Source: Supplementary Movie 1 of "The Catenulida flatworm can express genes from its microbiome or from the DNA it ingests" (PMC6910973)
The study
The authors give foreign DNA carrying a reporter gene to Stenostomum, tiny asexually reproducing freshwater flatworms (0.5 to 2 mm long), by electroporation, by feeding bacteria that carry plasmids, or by feeding naked DNA. They then check the worms for reporter fluorescence.

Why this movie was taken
It compares Stenostomum leucops of strain SL0-sm02 that consumed bacteria harbouring plasmids with the gfp gene with worms that ingested bacteria without the plasmids (control). Worms are viewed under bright-field (yellowish background) and fluorescence microscopy (black background; green is the GFP channel, filters at 475 and 509 nm). The gfp plasmid is probably pBac[3xp3-EGFPafm], whose artificial promoter has Pax-6 binding sites. Text cards overlie some frames; one says two SL0-sm02 worms are seen in the fluorescence channel. Which worm had which food is not known from the frames supplied. The main text cites this movie for electroporated SL0-sm01 worms, but the supplement and the card say SL0-sm02. Frame interval, time after feeding and scale are not stated.

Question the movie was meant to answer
Does green fluorescence differ between worms given the two kinds of bacteria, and if so, where in the body?

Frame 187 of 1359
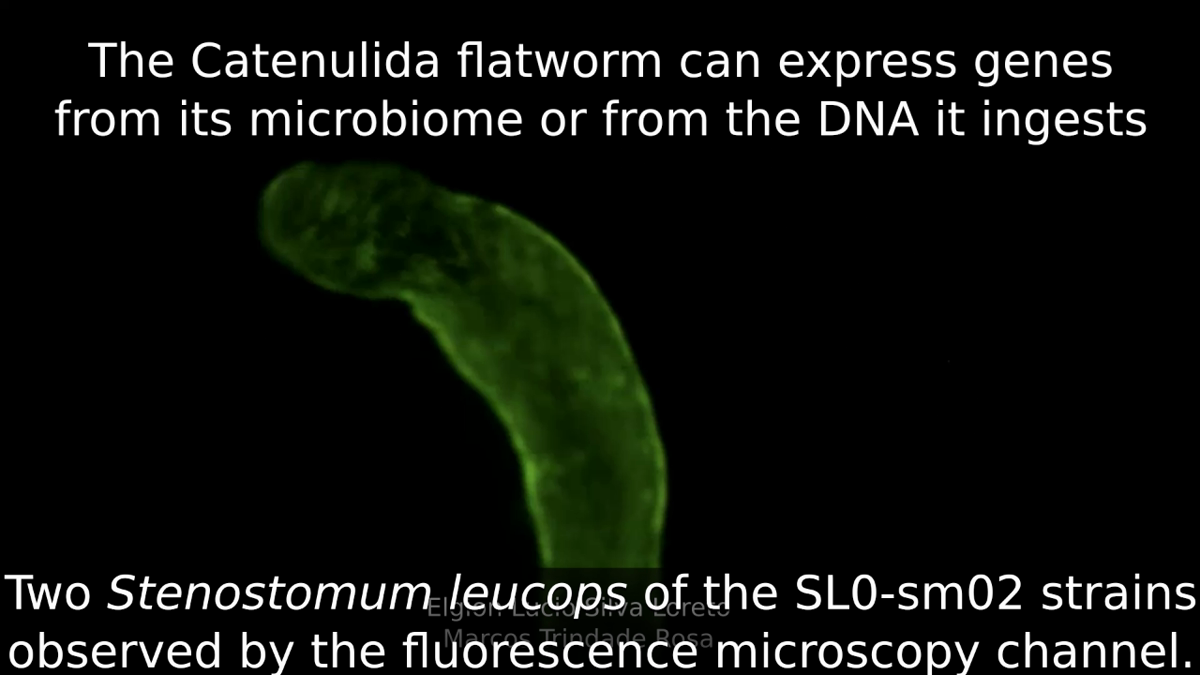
Stenostomum is a small freshwater catenulid flatworm: a ciliated epidermis encloses a loose parenchyma, a brain in the head, and a mouth and muscular pharynx opening into a simple blind gut. It swallows microbes whole, and gut cells take up what digestion releases. Most swallowed DNA should be degraded, so the experiment asks whether some plasmid survives, reaches worm nuclei and is transcribed into GFP. The probable promoter carries Pax-6 binding sites and in insects drives expression mainly in eyes and nervous tissue; where it would act in this worm is not established by this frame.

Here one worm, bent and running out of view, emits in the GFP channel along its visible length. The rounded end, set off by a slight narrowing, is probably the head; it is patchy, with a dim zone just behind it, perhaps at the pharynx. The trunk is more evenly lit and brightest along its margins, which suggests signal in the body wall, although looking edge-on through a curved surface also brightens a rim. No signal stands out as confined to the brain or gut. This worm's food is unknown and no second worm is evident, so reporter expression cannot yet be separated from autofluorescence.

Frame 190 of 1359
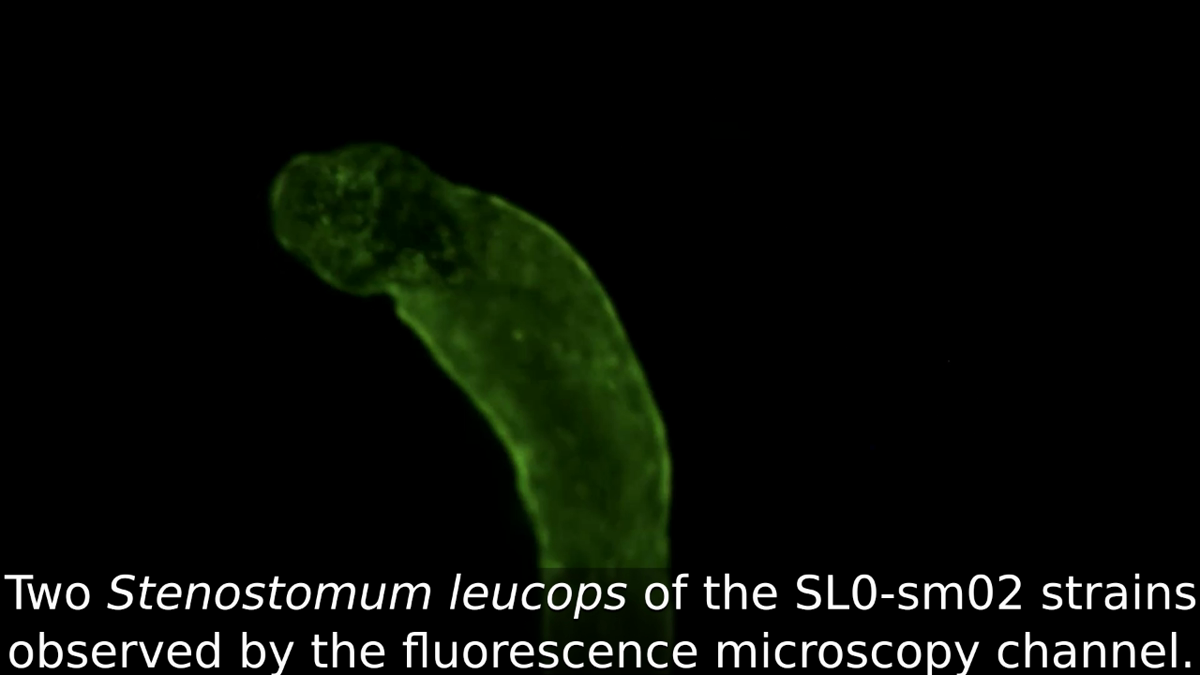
The worm is moving its front end while the trunk behind holds almost the same bend. The head has shortened and rounded up, and the notch where it meets the trunk on the inner side of the bend has sharpened. Body-wall muscle probably does this: longitudinal fibres pull the head back, and because the fluid-filled interior keeps its volume, the head bulges sideways as it shortens. Some rolling of the head could add to the effect.

The dim zone behind the head keeps its place in the body through this movement and now has a clearer front border, so it is probably a real region of weakly emitting tissue or open lumen; the pharynx remains a guess. In front of it the head shows finer grains, and a small bright point appears in the trunk, perhaps a granule or swallowed particle. These probably came into focus rather than formed. Trunk and margin signal is otherwise unchanged, giving no sign of new reporter expression and no new way to exclude autofluorescence.

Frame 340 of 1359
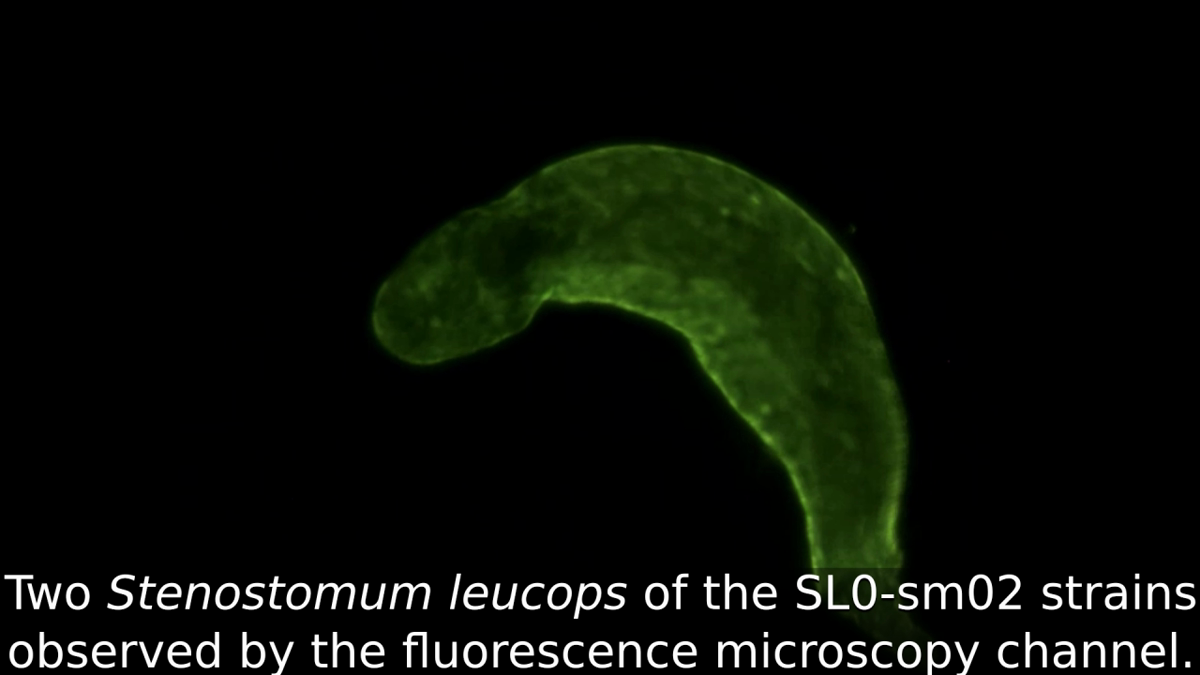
The worm swings its head, contracts strongly, then re-extends and curls its trunk into a deeper arc, as in searching behaviour, though the stimulus is unknown. The head first narrows and tips out of focus, reaches forward as the trunk straightens, then rounds up. Next the anterior trunk swells and the hind trunk is drawn up behind it, until the body is a short spindle with its crumpled tail base in view. Longitudinal muscle probably does this, crumpling the surface as the body shortens. Circular muscle then probably squeezes the fluid-filled body long again: the head becomes a slim cone, the tail slides back out of view, and the head later ends blunt. Tilting accounts for some of the head's changes.

As the arc deepens, the inner flank shows a broad, mottled bright band while the middle and outer trunk stay dimmer. Longitudinal muscle shortening that side would crowd and fold its tissue, putting more emitting material in the light path. The band already showed in straighter postures, so a real flank difference or body tilt may contribute; new GFP is not needed to explain it.

The dim zone stays at the head–trunk junction, fitting a pharynx without proving it. Several bright points recur along the outer flank, probably granules carried with the body; gland secretions and swallowed matter remain possible. Autofluorescence is still not excluded.

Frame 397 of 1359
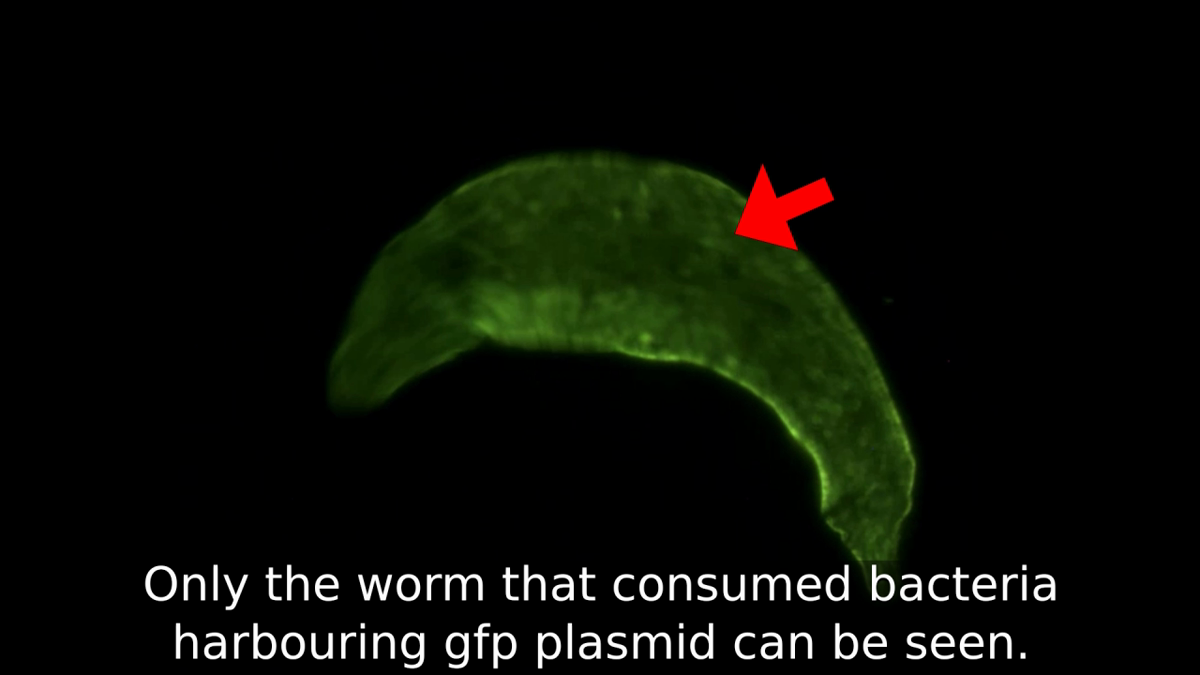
The worm pulls its front half back, then extends it again with the head curled inward. The anterior trunk first straightens, then shortens and swells until the head almost merges with it while the hind trunk thins; next it lengthens and the head tips out of focus. Longitudinal muscle shortening the front probably does this, with circular muscle re-extending it. The hind end stays nearly in place, perhaps as an anchor.

The inner-flank band persists when the anterior trunk straightens and brightens where it shortens. Crowding therefore adds to the signal, but a lasting flank difference or tilt now seems likelier than bending alone.

The card identifies this as the worm fed gfp-plasmid bacteria. Its signal is diffuse, fainter in the head than in the trunk, and shows no neural pattern. The extent of the gut cannot be seen in this view, so GFP in tissue cannot yet be separated from fluorescent food. If the control lies unseen in this field, shared autofluorescence becomes less likely; these frames do not show an outline of it.

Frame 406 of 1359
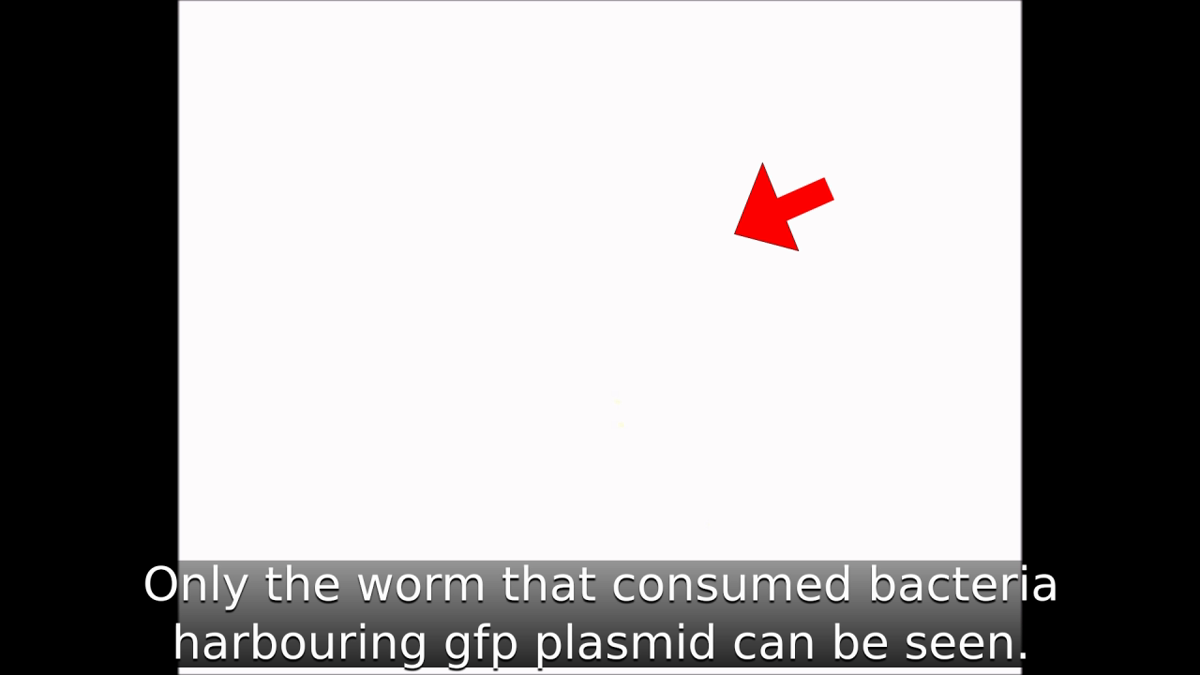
The worm nearly holds its pose, with the hind end staying in place and the arc unchanged while the head extends slightly further, probably as circular muscle finishes the re-extension already under way. Before the view whites out, many fine bright points show across the middle and outer trunk, where the tissue had looked smoother. They could be epidermal or parenchymal granules, gland cells or scattered emitting cells. Sharper focus and the first transmitted light probably reveal them, since GFP synthesis and folding would normally take far longer than a few frames.

A second worm's flank now appears as a thin dark line inside the arc, lit by the first transmitted light while the first worm is still emitting. This neighbour, presumably the control, therefore lay under the same excitation without showing a bright outline of its own. A faint glow, a few percent of the emitter's brightness, spills from the emitter's inner flank, fades out within about a third of a body width and is missing from the free outer flank. Light scattered into the neighbour's tissue explains this better than emission of its own. Autofluorescence shared equally by all worms becomes unlikely, while diet-related autofluorescence is not excluded. The first worm then vanishes because bright-field light saturates the camera, so GFP has not been lost.

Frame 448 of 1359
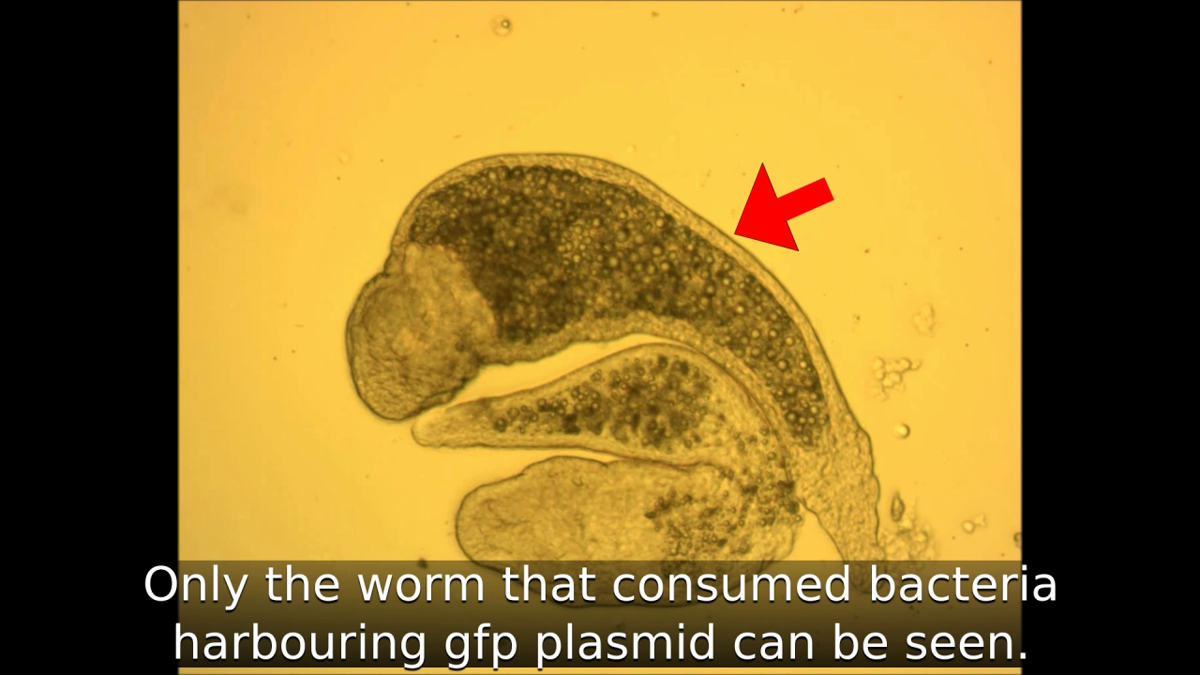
The light now reveals two worms and how differently their guts are loaded. In the arrowed, plasmid-fed worm, dark cells or contents packed with round, refractile droplets, probably lipid or digestive vacuoles, fill nearly the whole trunk width and stop sharply behind the pale head and pharynx region. The head shortens and bulges again, probably by longitudinal muscle contraction.

The second worm, presumably the control, lies folded in the arc where its flank had just come into view, with a sparser gut, and extends its tapered end toward the first worm's head. Both worms were therefore excited together and only one emitted clearly, which weakens autofluorescence shared by all worms.

Because the gut fills the trunk, a trunk-wide signal could come from gut as well as body wall, and the bright points could be gut droplets. Emission from the gut-free head still favours GFP in tissue, but the fuller gut could add food or lipid autofluorescence.

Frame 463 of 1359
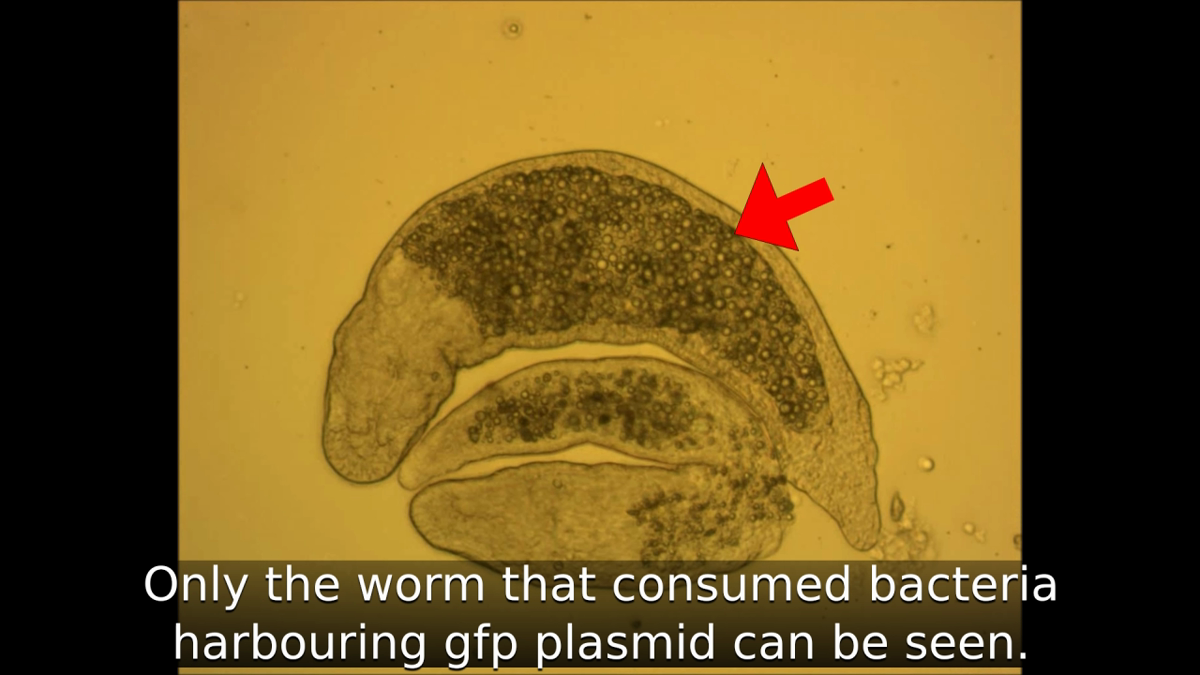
The plasmid-fed worm re-extends its head, slowly at first and then quickly, turning a rounded knob into a blunt finger and smoothing out the notch at the head–trunk junction. Circular muscle probably squeezes the head as its longitudinal fibres relax. The hind tip draws in over the same interval, so tail contraction may push some fluid forward, and my idea of a fixed anchor there is weakened. The packed gut keeps its sharp front and does not enter the lengthening head, so tissue or an attachment there probably holds it back.

The control bends its tapered end away from the other worm's advancing head while its blunt end extends. The broad gut-free region behind that blunt end makes it probably the head, and the tapered end the tail. Contact may trigger the bend, but simple pushing could also explain it.

The card says only the plasmid-fed worm is visible in fluorescence, which supports a difference between worms, but with one worm per diet and unequal gut loads this does not prove GFP expression.

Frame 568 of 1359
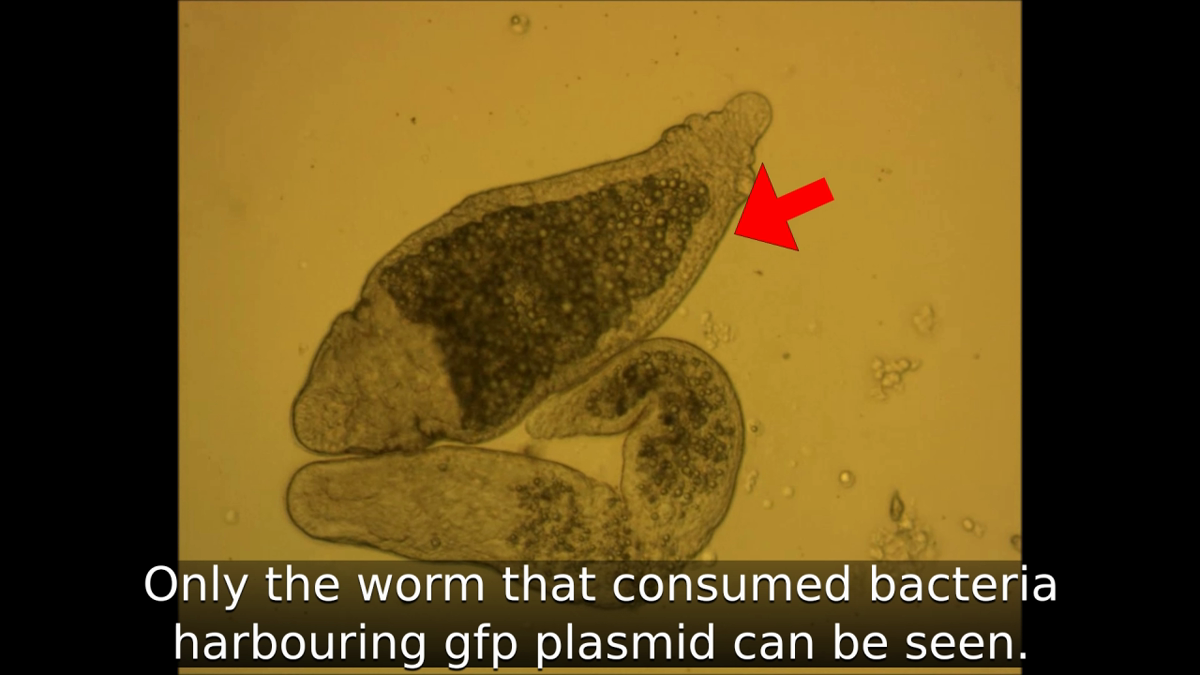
The plasmid-fed worm opens its arc and contracts into a short, broad spindle. Its tail draws in first and then swings outward, so the hind end is not anchored. The tail's surface buckles into folds behind a small terminal knob, as expected when longitudinal muscle shortens the body faster than the epidermis can shrink. The head lengthens, rounds up, stretches into a slim cone, then shortens again with creases near its junction with the trunk.

Shortening squeezes the gut into a wider, denser mass: it passes about 40–42% of the background light at the end, against about 46% before. The rest of the darkening is probably the camera's exposure settling after the earlier glare. A patch of clearer droplets stays in mid-gut, suggesting that the droplets sit inside gut cells rather than flowing freely in a lumen. This dark mass may also have absorbed emission, helping the pale margins look brighter in the GFP view.

The control briefly balls up its tail, re-extends it into a hook, then lengthens its head. Its sparse gut spreads around the bend. Both worms remain active, so unequal fluorescence is unlikely to reflect a dead or moribund worm.

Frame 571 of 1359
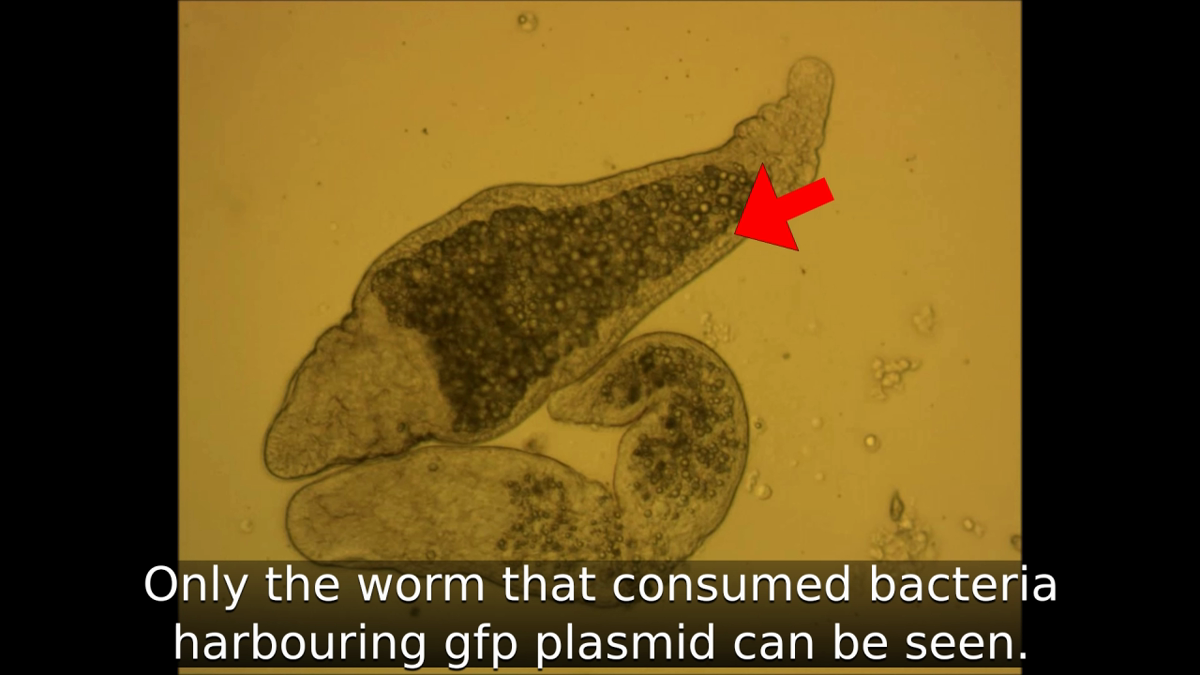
The plasmid-fed worm rebounds from its contraction by lengthening at both ends at once. Its head stretches from a short, rounded stub into a blunt cone, its tail knob becomes a finger reaching outward, and its trunk narrows. Circular muscle probably squeezes the fluid-filled trunk while longitudinal fibres relax, pushing volume both ways. The folds at the tail base persist, so the body wall there has not yet been pulled taut.

The gut follows passively: it becomes longer and thinner, and its rear reaches further toward the tail. It still passes about the same share of the background light, 41% against 42%, so this brief stretch does not show whether crowding alone caused its earlier darkness. The clearer mid-gut patch keeps its place among the droplets and the gut front stays sharp, again favouring droplets held in tissue.

The control largely keeps its hooked pose, so the extension belongs to one worm. Bright-field frames add nothing about GFP.

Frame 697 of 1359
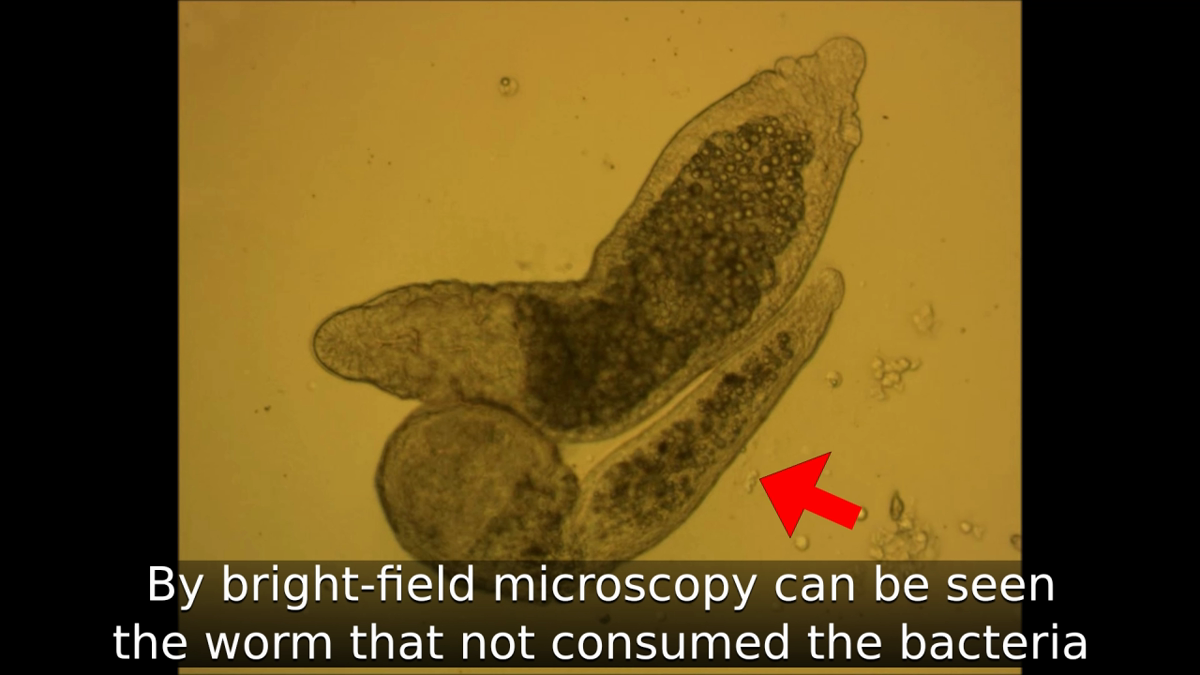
The control worm now unfolds its hook and redistributes its volume. It first extends its head while its tail shortens; the tail then swings clear and stays stubby, before finally stretching into a slim finger along its neighbour's flank as the head draws into a ball. Probably longitudinal muscle shortens one end while circular muscle lengthens the other, with internal fluid coupling them. Its sparse gut contents string out along the narrowing tail.

The plasmid-fed worm arches, shortens, stretches its hind trunk, then swells there again as its head lengthens and turns aside. Its gut front and clearer mid-gut patch survive all this, further supporting droplets held in tissue. Creases at its tail base persist even during stretching, so contraction alone may not explain them.

The card confirms which worm is the control, but its wording, "not consumed the bacteria," leaves open whether it ate plasmid-free bacteria or none. If none, diet itself could contribute to the gut and fluorescence differences.

